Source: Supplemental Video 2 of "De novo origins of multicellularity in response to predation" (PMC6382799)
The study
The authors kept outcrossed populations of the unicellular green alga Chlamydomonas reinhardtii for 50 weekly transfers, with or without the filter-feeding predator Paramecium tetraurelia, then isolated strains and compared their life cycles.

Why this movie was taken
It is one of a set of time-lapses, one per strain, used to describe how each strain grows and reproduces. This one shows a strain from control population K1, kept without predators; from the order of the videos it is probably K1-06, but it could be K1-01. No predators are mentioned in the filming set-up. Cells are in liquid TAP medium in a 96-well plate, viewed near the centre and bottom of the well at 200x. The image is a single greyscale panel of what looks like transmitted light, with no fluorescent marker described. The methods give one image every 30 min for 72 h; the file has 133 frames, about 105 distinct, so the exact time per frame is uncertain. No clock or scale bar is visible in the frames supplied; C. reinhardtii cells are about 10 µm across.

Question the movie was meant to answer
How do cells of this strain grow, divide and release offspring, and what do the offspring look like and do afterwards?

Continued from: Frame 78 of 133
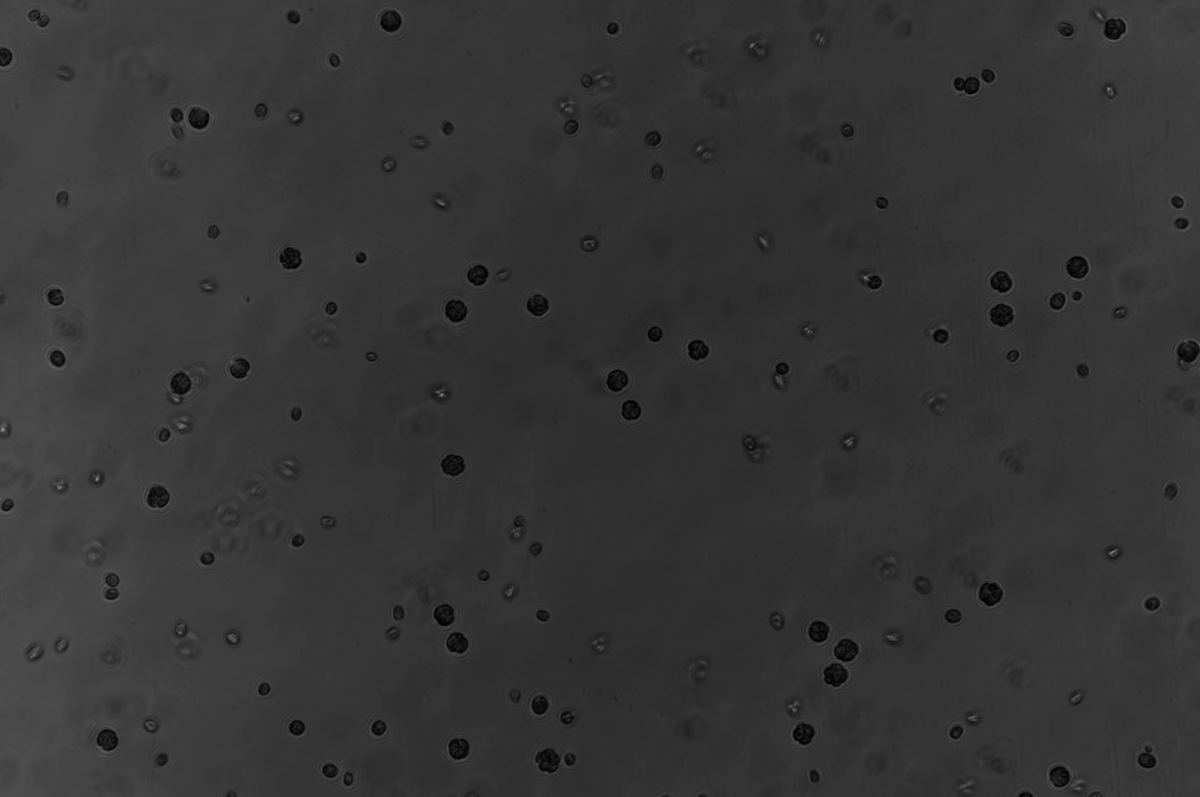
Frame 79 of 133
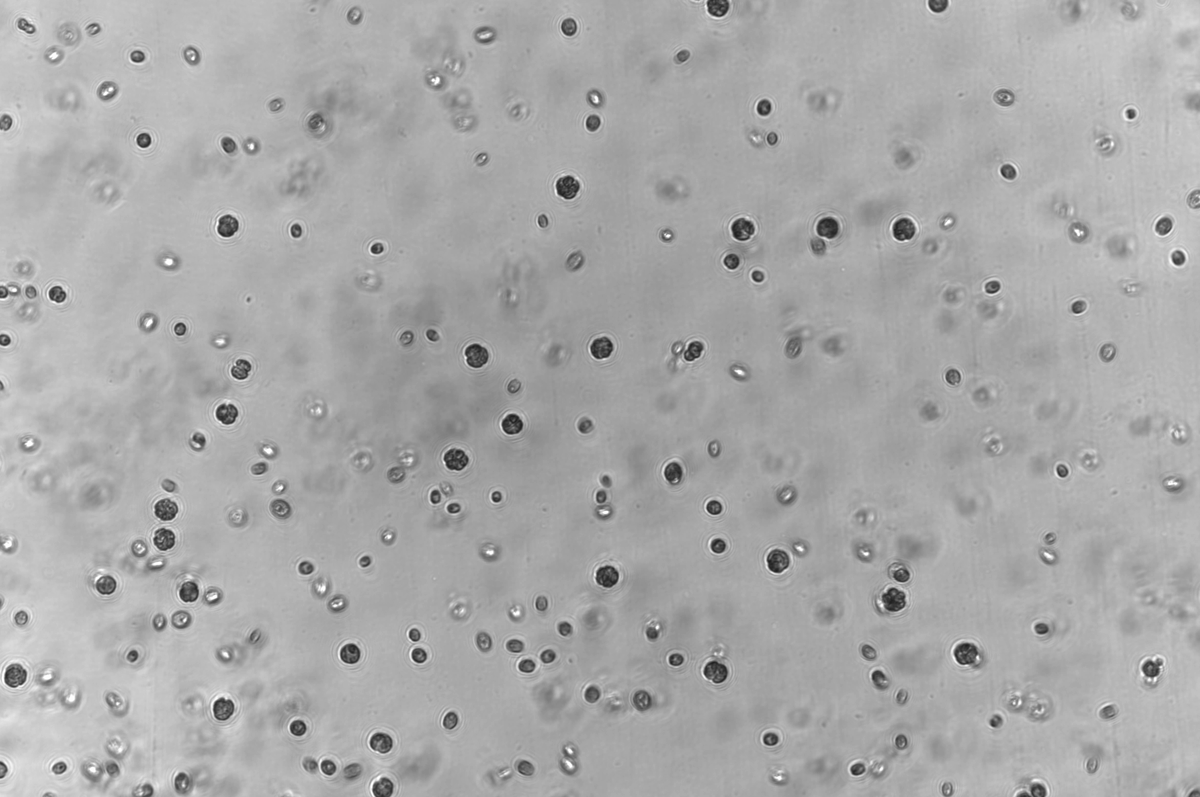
Multiple fission continues, and individual broods are at different stages. The settled cell left of centre now has a sharper cleft between two lobes while still holding its place, which strengthens the case for a first cleavage over a chance overlap. Another settled cell, near the left edge, also looks more lobed and may be cleaving. One many-lobed rosette near the centre has barely moved and has not opened. In other work, daughters finish building walls and flagella before their hatching enzyme digests the mother wall, so its brood may be at that stage.

Mothers remain about as common, while small oval cells have rebounded. Recent hatching probably contributes, as do swimming and mixing, but brighter illumination also exposes faint cells, so the earlier apparent loss of newborns was probably partly poor visibility as well as swimming out of focus. Loose groups of ovals at lower centre could be fresh broods, but no opening was caught. Most small cells remain separate.

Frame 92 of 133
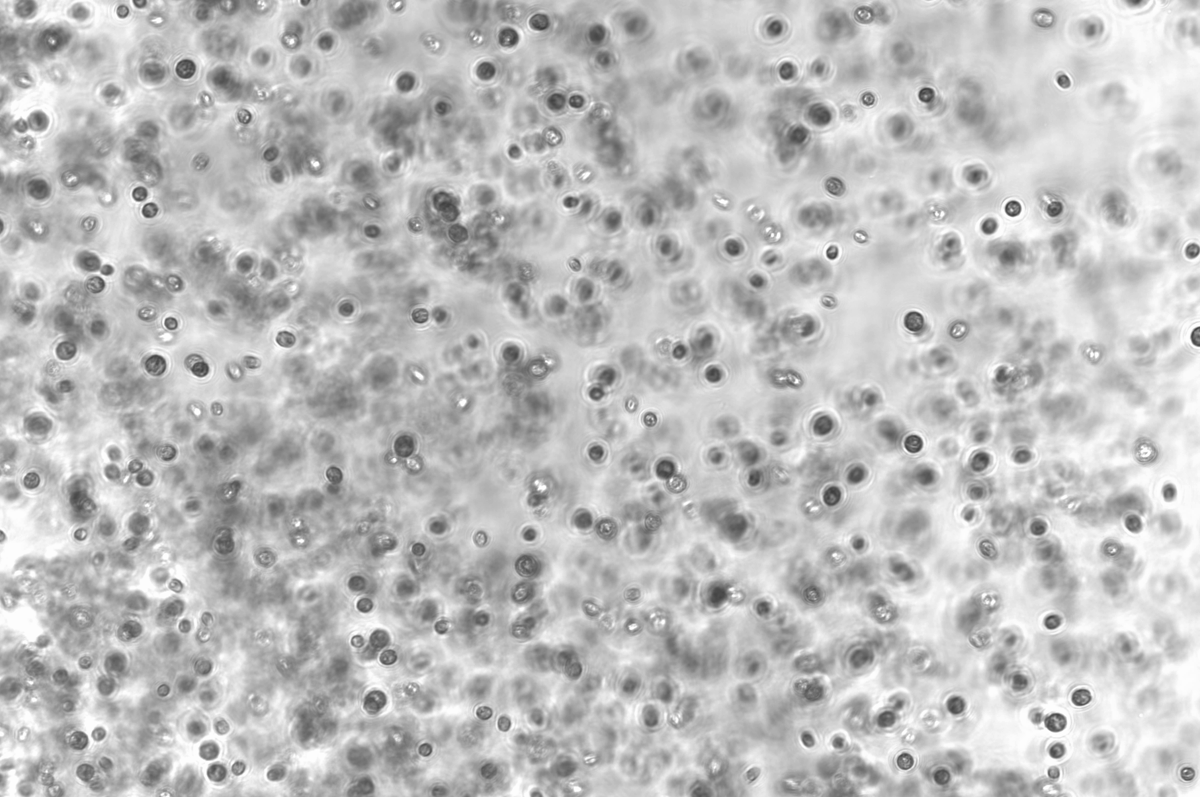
Daughters of the second wave are accumulating, and new mothers are still entering cleavage beside them. Compact, mostly lobed mothers rose to about three dozen early in the interval, then fell by about half as small ovals multiplied, the exchange expected when broods hatch. They were plentiful again in the last sharp image. The final image is focused on another depth, so the scarcity of rosettes in it is a focus effect and does not mean that the mothers have emptied.

The settled, cleft cell left of centre shows release in steps. It had roughly doubled in volume before cleaving, its lobes loosened early in this interval, and in the next image two small, separate cells lay at its site. Both had left within a few images. It therefore made about two daughters, and these dispersed.

Cells now fill many depths and first packed densely at the lower left before spreading. That patchiness probably reflects swimming, perhaps phototaxis, together with convection; local division alone would not easily produce it. Brief tight groups of ovals could be fresh broods or overlaps.

Many daughters look rounder and somewhat larger, probably re-entering G1, though focus changes blur size comparisons. Crowding should increasingly shade cells and deplete nutrients, but no slowing of growth is visible yet.

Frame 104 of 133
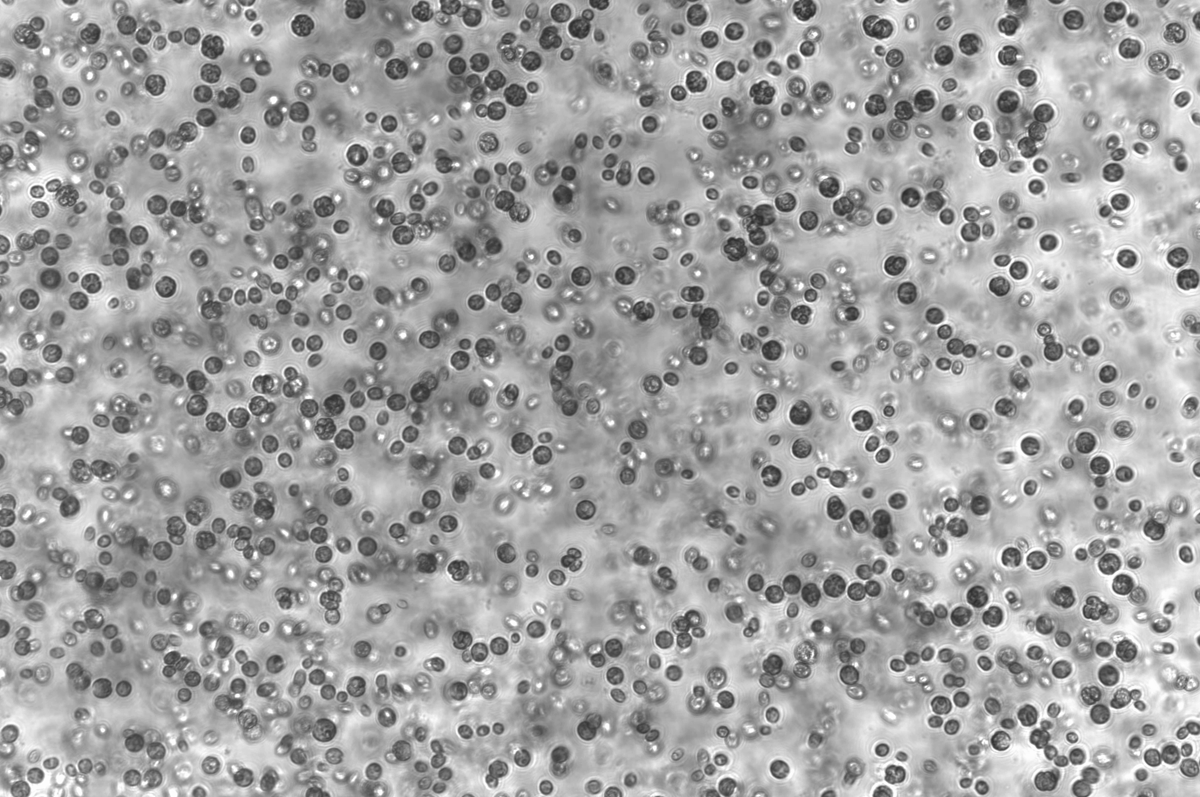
The population is in another overlapping round of multiple fission, with growing cells, dividing mothers and small daughters now side by side. Large round cells and compact rosettes, many with four or more visible lobes, rose severalfold to a peak about two-thirds of the way through. Small ovals and medium round cells then continued to multiply, filling the sparse right side. Hatching probably supplies many of them, but settling and mixing must also contribute, because few cells can be followed and no release was caught. A few loose groups of ovals resemble opening broods, yet most small cells are separate, again arguing against lasting clusters.

The hazy crowd cleared abruptly near the start and mothers reappeared at once, too fast for newborns to have grown and cleaved, so the return of focus accounts for that step. The later rise, seen through sharp images, is better evidence for a real increase in dividing cells.

Large cells were relatively commoner on the emptier right while smaller ones prevailed on the left, perhaps because swimmers and flagella-less dividing cells distribute differently. Continued cleavage shows that crowding has not yet halted the cell cycle.

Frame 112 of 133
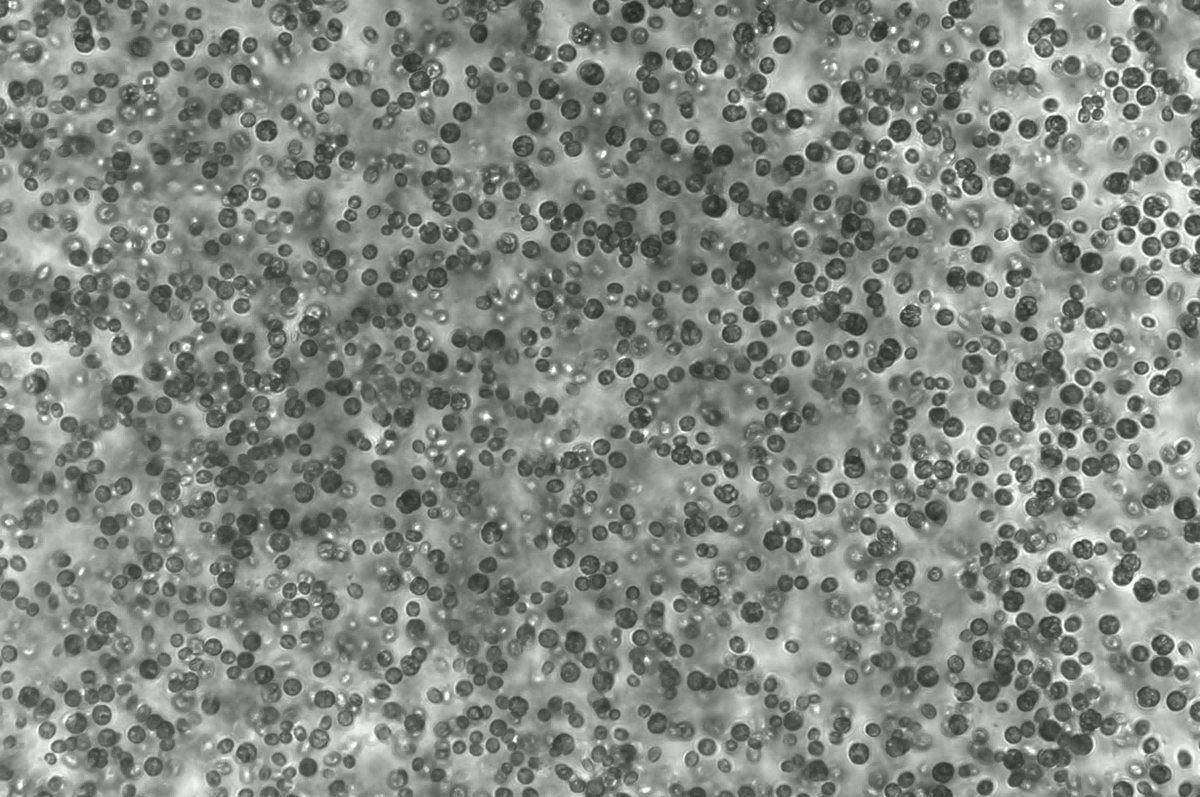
The population is still growing and dividing out of step, and it is now filling the last open space in this plane. Cells in focus rose by nearly a third across the field, and on the sparser right side by about half. The rise there was spread over the interval and was not a single surge, so steady hatching of earlier broods and growth of their daughters can supply much of it. Large cells kept about the same share of the population while total numbers grew, so new mothers must have been replacing those that hatched, unless settling or convection delivered them to this layer.

The left-right contrast in cell number has disappeared, although large cells remain somewhat commoner on the right. The earlier pattern therefore looks more like shifting transport than a fixed separation of mothers from swimmers.

A few pale, loose groups near the upper right could be opening broods, but none was followed through release. Most cells are still separate. Cells stacked above the focal plane probably add to the darkening, so self-shading should be rising, yet rosettes show that crowding has not stopped cleavage.

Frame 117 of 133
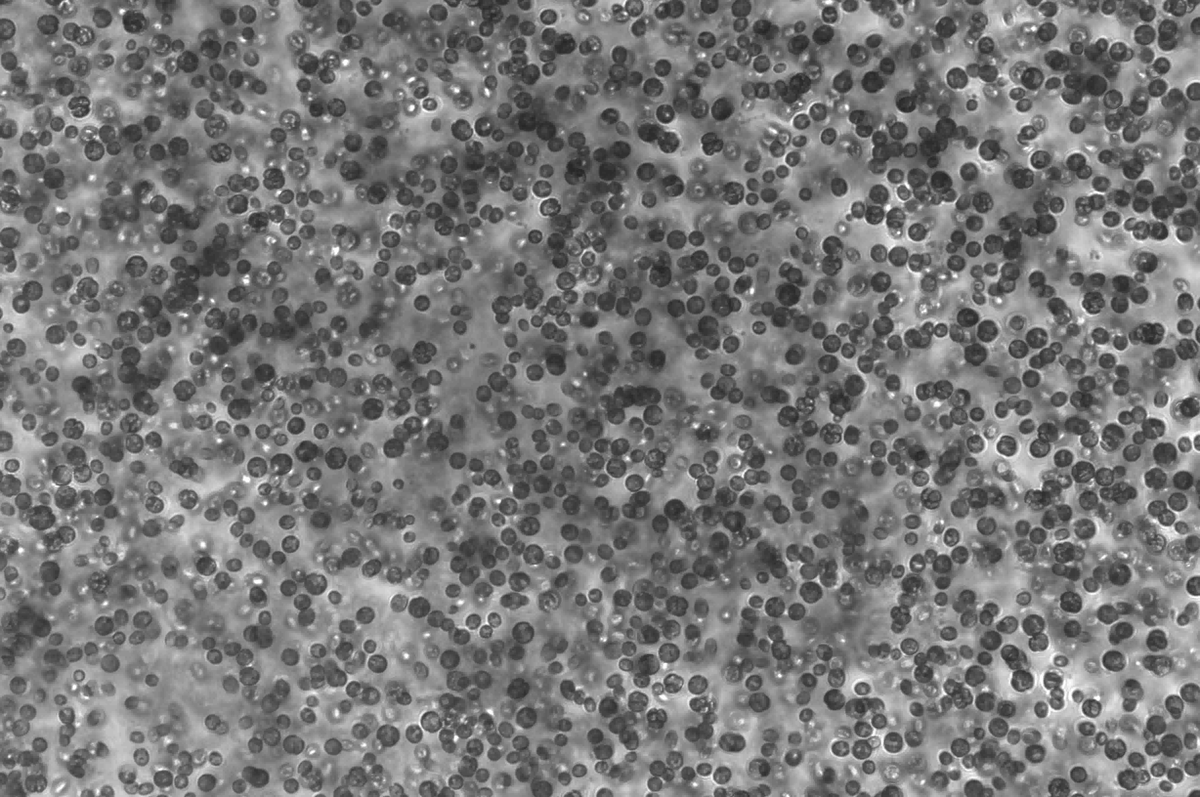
The population remains in asynchronous growth and division, and cells at every stage are now mixed across this plane. The number of cells in focus has levelled off, and the mix of small, medium and large cells on the left is essentially unchanged, so neither hatching nor growth shows a net effect in this layer. On the right, large round cells and rosettes make up a slightly bigger share. Nearly every cell changes place between images, so mixing alone could produce that difference, and a balance between hatching, growth and exchange with other depths could hold the count steady.

Rosettes keep appearing, so some cells still reach commitment size and cleave despite crowding. No brood was followed through release, and the tight contacts now common are probably chance overlaps at high density, because none persists as a recognisable cluster. The blurred dark patches probably mark cells stacked at other depths and shift from image to image, consistent with swimming or convection. Self-shading and acetate depletion are likely building, but no arrest is visible.

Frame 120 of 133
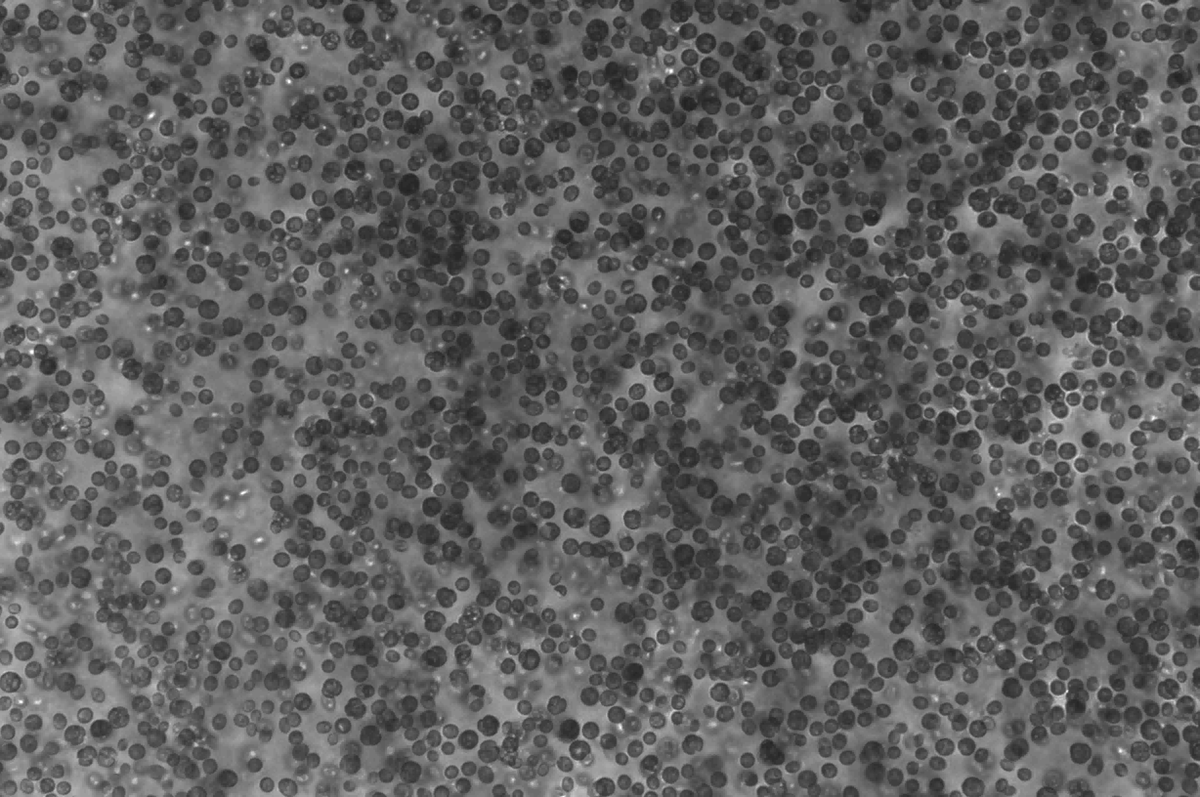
The population is packing more densely into this plane, while growth and cleavage continue out of step. Cell number changed little at first, then rose over the last two images. Small and medium cells account for the increase; the number of large cells stayed about the same, so their share fell. Hatching broods would shift the mix in that direction, but one or two intervals are too short for newborns to reach medium size. Settling, convective delivery or a slight focus shift therefore probably supplied much of the rise, on top of broods released earlier. Fewer bright, defocused cells at the end also fit cells coming into this layer.

Lobed mothers persist toward the right, so some cells are still cleaving, though smooth round cells, probably in G1, predominate. Tight groups of small bodies there could be opening broods, but none can be followed between images. Touching neighbours keep changing, again giving no evidence of lasting clusters. The denser cell layers probably deepen self-shading, although dimmer illumination may add to the darkening.

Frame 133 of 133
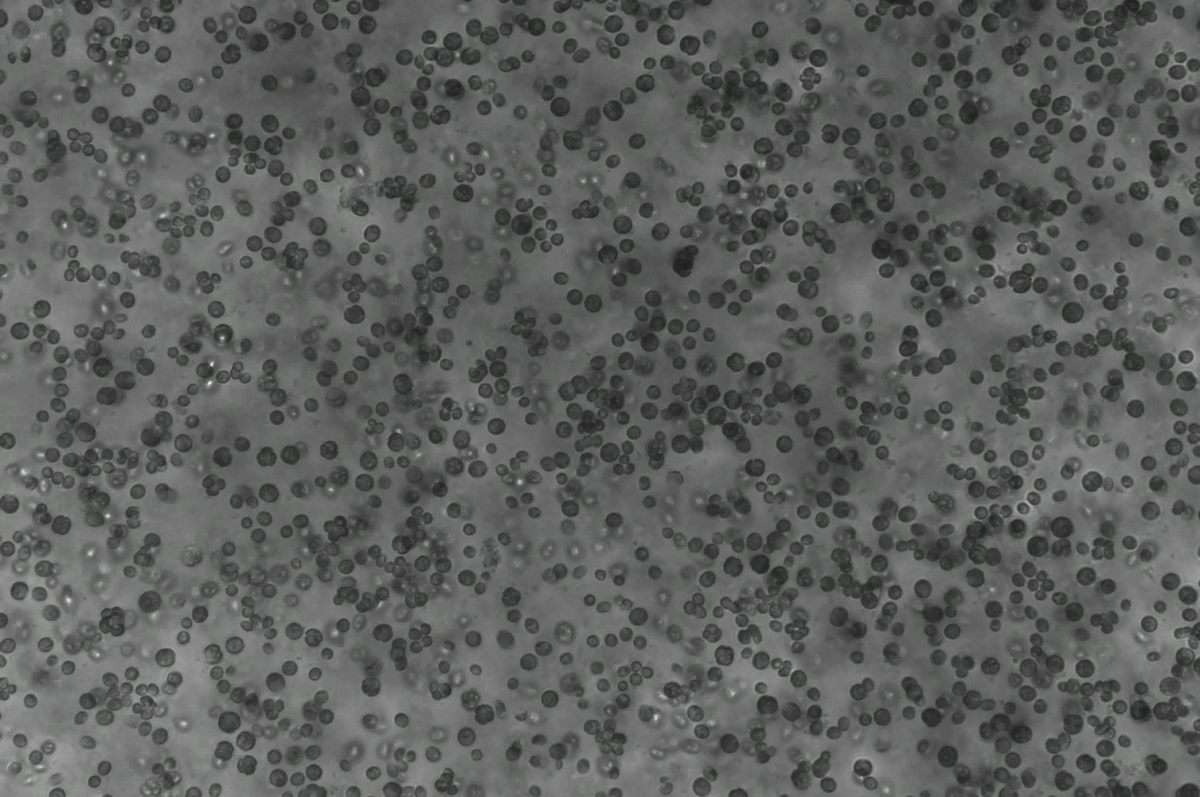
The population is still turning mothers into small daughters, even as cells leave this plane. Density peaked at the start, then declined gradually, with about a quarter fewer cells in focus by the end and about a third less of the field covered. Small ovals became relatively commoner and the number of large, round cells fell by more than a third, the shift expected from cleavage and hatching. Hatching raises number, however, so the fall needs net loss from the layer, probably by swimming, convection or a focus shift. Blurred cells remain at other depths, and nothing suggests mass lysis, so this is not evidence of population decline.

Loose groups of about four small ovals are now easier to see. Many are probably opening broods from two cleavage rounds, though none was followed through release and chance contacts remain possible. The movie ends before their separation can be tested, but most daughters are single, and earlier broods dispersed.

The field stays dim despite thinning, so earlier darkening is weak evidence for self-shading. Small daughters and a few remaining lobed mothers argue against complete arrest, though slower growth cannot be excluded.

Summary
Single vegetative *Chlamydomonas* cells grew, divided by multiple fission and mostly dispersed as single daughters. Times are approximate, assuming about 30 min per frame.

- Frames 1–12 (0–6 h): Sparse cells changed place between images, probably mainly by swimming. Settled cells enlarged slowly, doubling in volume in roughly 20 frames.
- Frames 13–31 (6–15 h): A settled central cell cleaved in place into probably four, held for about 12 frames, and opened at 26. A lower-right mother left about five small cells beside its site at 31.
- Frames 31–54 (15–27 h): Small oval daughters became common. A second central cell cleaved and came apart. The long-growing lower-left cell furrowed at 45, became a rosette of about eight, and was gone at 54.
- Frames 59–91 (29–45 h): Daughters had re-entered growth, and a second, partly coordinated wave followed. Two settled cells, at the right and left of centre, made broods of about two (65–70, 78–82).
- Frames 92–133 (46–66 h): Lobed mothers became abundant by 100, and overlapping rounds filled the layer with cells of all stages. Numbers peaked at 120, then fell by about a quarter. Mixing, settling and focus also altered counts. Loose groups of about four appeared at the end.

Growth thus sets up one to three rapid cleavages, and release returns daughters to growth.

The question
Cells enlarge as single bodies, cleave repeatedly within a compact mother, and release several small, oval daughters that mostly separate, grow rounder and divide again. Growth and cleavage are clear in several settled cells (3–25, 28–45, 3–53, 59–66, 60–82). Release is bracketed between neighbouring images: broods were intact in one and open in the next (25–26, 30–31, 71–72), and the two-daughter broods came apart in steps. The opening of the mother wall is too quick for this sampling, and flagella and walls are unresolved. Swimming is inferred from changing positions, and daughters' regrowth mainly from the population. No traceable brood stayed together. By contrast, cell groups in Supplemental Video 8 remain attached and keep enlarging throughout. Loose groups at 133 leave the latest broods' fate open.

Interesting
1. Brood size follows how much the mother grew. The two mothers that roughly doubled in volume while settled made about two daughters; one that grew nearly fivefold made about eight. The eight-cell mother grew no more slowly than the central cell, and at first furrow had about twice its volume, one extra division's worth. A mitotic sizer of this kind is known in this species [PMC2955706, PMC4841777]. Confidence is moderate, because broods are few, birth sizes unknown and lobes partly hidden. Track immobilised cells from hatching, measuring mother volume and daughter number.

2. Division became partly coordinated. Rosettes were abundant around frames 76–82 although the starting cells differed in size. A shared response to transfer into fresh medium or to lighting could align cycles, but settling of mothers could exaggerate the wave. Confidence is moderate. Score division fractions in mixed samples under constant light, with varied transfer times.

3. Loose groups of about four were conspicuous at the end. Crowding or nutrient depletion might slow hatching or dispersal, or cut cleavage rounds. Freshly opened broods and chance contacts are alternatives, so confidence is low. Image faster, dilute late cultures into fresh or spent medium, and add hatching enzyme to see whether groups separate.

